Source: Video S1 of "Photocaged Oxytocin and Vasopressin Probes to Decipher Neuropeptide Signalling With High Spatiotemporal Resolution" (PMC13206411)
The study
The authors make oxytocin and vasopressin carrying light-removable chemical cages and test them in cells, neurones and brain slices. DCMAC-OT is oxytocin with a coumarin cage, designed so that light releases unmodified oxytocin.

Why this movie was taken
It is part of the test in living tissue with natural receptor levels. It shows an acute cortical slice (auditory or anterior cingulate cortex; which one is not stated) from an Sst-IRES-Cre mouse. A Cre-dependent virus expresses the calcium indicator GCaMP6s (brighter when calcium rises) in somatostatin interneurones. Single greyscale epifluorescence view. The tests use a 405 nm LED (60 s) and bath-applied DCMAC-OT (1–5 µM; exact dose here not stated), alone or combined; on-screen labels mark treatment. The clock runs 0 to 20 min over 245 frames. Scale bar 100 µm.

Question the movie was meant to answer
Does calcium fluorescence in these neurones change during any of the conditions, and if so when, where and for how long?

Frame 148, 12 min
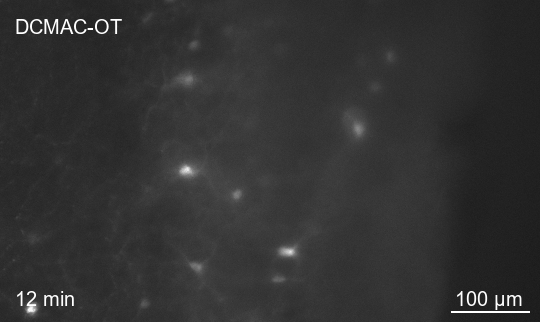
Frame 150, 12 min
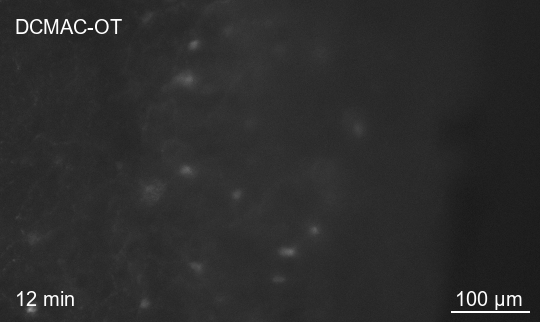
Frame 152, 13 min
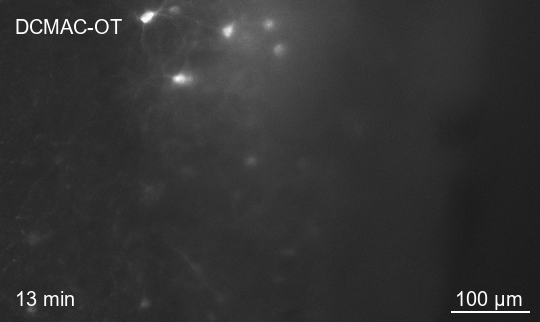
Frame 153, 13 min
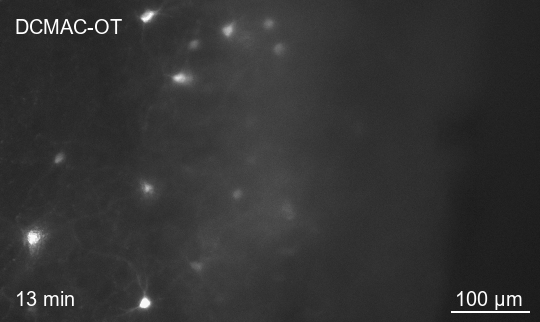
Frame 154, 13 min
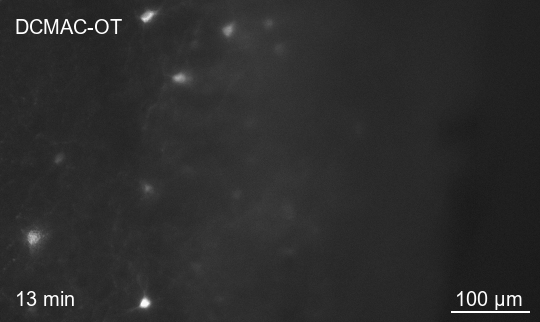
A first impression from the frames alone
The released-oxytocin response visits spatial groups of interneurones in turn instead of exciting the field together. Frames: the near-margin, mid-tissue and rectangular somata dominate in 147-148. By 152 they are almost dark and a tight upper group is intense. In 153 lower and fibre-zone cells join. The tissue haze moves with the active group, upper in 152 and lower in 153, while the cell-poor margin changes little. Inference: uniform light and bath peptide would not by themselves order the cells this way. Local ensembles may be coupled by gap junctions or shared excitatory input, possibly with one group suppressing another. Uneven peptide penetration could set first latencies, but explains poorly why early groups fall while later ones rise under continuing light.

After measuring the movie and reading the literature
Oxytocin-triggered interneurones light up in staggered volleys
In one mouse brain slice, light-released oxytocin made 25 clear somatostatin interneurones start their calcium bursts at different times over about 40 seconds (12 early, 13 late), but much of the tissue glowed in both the early and the late phase, so activity did not simply move from one place to the next.

The first reader saw something real but read too much into it. With caged oxytocin present and the 405 nm light on, somatostatin interneurones in this slice do not start together. Of 25 clear somata, 12 begin in frames 147-149, none in 150 and 13 in 151-153. The late ones begin mainly at the top, then low and left; the early ones are spread across the field. With light alone, 0 of these 25 respond; in the antagonist movie one soma lights, in the last LED frame.

Three measurements speak against spatial groups taking turns. First, after removing glare, 150 of 230 patches of tissue between the somata brightened in both phases and 54 in the late phase only; stricter settings lower the first number to 52. At frame 153 the upper glow persists while the lower joins. Second, nearest neighbours are no more alike than chance, p=0.61. Third, 3 of 12 early cells fire again late. Position and onset are related, but weakly (r=0.15, p=0.016), and a simple margin-to-depth trend, itself borderline (p about 0.05), accounts for it. 

Suppression of one group by another has no support: early and late cells fade equally fast, 6.7 and 6.9 s to half, and two cells burst alone in the dark with similar decay. Early cells fall because a burst ends.

My reading, untested, is that oxytocin receptor signalling makes these cells burst and shared network input partly groups the bursts into two phases. The nearest paper I opened shows Gq-driven amygdala parvalbumin interneurones bursting together every 15-80 s (PMC8917207). What is left as new is the cell-by-cell timing of cortical somatostatin neurones, in one slice. The rival, independent latencies along a depth gradient, is nearly as good: onset counts alone do not differ from even timing (p=0.22; 0.12 for all rises), and 21 of 24 strong somata rose once.

The paper gives no account of order or grouping that I found, but Figure 8D plots a double-peaked mean. Its peaks, and two small bumps before the light, resemble this movie's trace; the bumps come here from two single cells. By eye, and as inference, that curve is dominated by this slice, so it does not show that the double response repeats. Figure 8B resembles frame 153 and hides the early cells.

The authors' 4 Hz recordings of all five slices would decide whether the two phases and the depth trend recur; repeated pulses with synaptic and gap-junction blockers would separate network grouping from independent bursting.

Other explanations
1. Independent cells with random latencies plus a depth gradient of peptide, receptor level or cell type: about 35%. For: planar trend absorbs all measurable clustering; timing counts compatible with uniform; 21 of 24 strong somata rose only once. Against: regional haze jumps, two-phase haze, three cells re-rising together at 153.
2. Tight local ensembles joined by gap junctions: about 8%. For: four upper cells start at 152. Against: nearest neighbours p=0.61; cells 47-53 um apart start 3-6 frames apart (8 and 4; 8 and 7; 22 and 6). Blockers not tested.
3. One group suppressing the next: about 3%. Against: equal decay; cells 8, 15, 16 re-rise in the late phase; no clear undershoot at 151-153; neocortical SST cells largely avoid inhibiting each other. Slow subthreshold inhibition would be invisible.
4. Order set by local light: about 3%. Later cells sit where the LED brightness step is larger (rho 0.40, p=0.045), opposite to a dose effect; the step is only a proxy.
5. Artefact: about 1%. Glare is real and was subtracted; drift is at most 0.7 px.

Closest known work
Nearest: PMC8917207 (opened, passages). Gq activation of amygdala parvalbumin interneurones gives recurrent synchronised bursts, about 3.6 s long, 15-80 s apart, suggested to come from different interneurones. Same: Gq drive, intermittent grouped bursts, similar time scale. Different: PV cells, amygdala, electrophysiology, no oxytocin, no map. Left as new: a view of which cortical SST somata start when after released oxytocin, 25 cells in one slice.
PMC7846278 (opened, passages): oxytocin depolarises SST cells in visual cortex slices (14/17); no SST population timing seen in the passages read.
PMC3897672 (opened, passages): GCaMP shows synchronised hilar SST cells in 4-AP, with mono- and biphasic responses; no peptide.
PMC10932319 (opened, passages): TGOT excites single CA1 interneurones.
PMC12923783 (opened, passages): TGOT excites prefrontal oxytocin-receptor cells.
PMC5601977 (opened, passages): SST electrical coupling, background.
PMC5511369 (abstract only): clustered, electrically coupled sister interneurones.

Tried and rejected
Nearest-neighbour onset similarity: none, p=0.61. Residual clustering after a planar trend: none; the positive control shows the raw Mantel test finds ordered layouts, but its power on residuals was not measured. Same-group distance p=0.004 is post hoc, since I chose the groups. Uneven timing: p=0.22 and 0.12; dip tests post hoc and mixed. Two-peaked haze in 206 of 230 blocks: withdrawn, glare; 52-150 of 230 depending on threshold and glare factor. Suppression: no support from decay or undershoot. Light dose: wrong direction. Trace anti-correlation: none; mean about +0.2 near, +0.02 beyond 300 px-scaled um. Text and clock detections discarded. Cell 0 lies beside the clock; results hold without it. Could not test: repeat order, timing under 5 s, pharmacology, other slices.

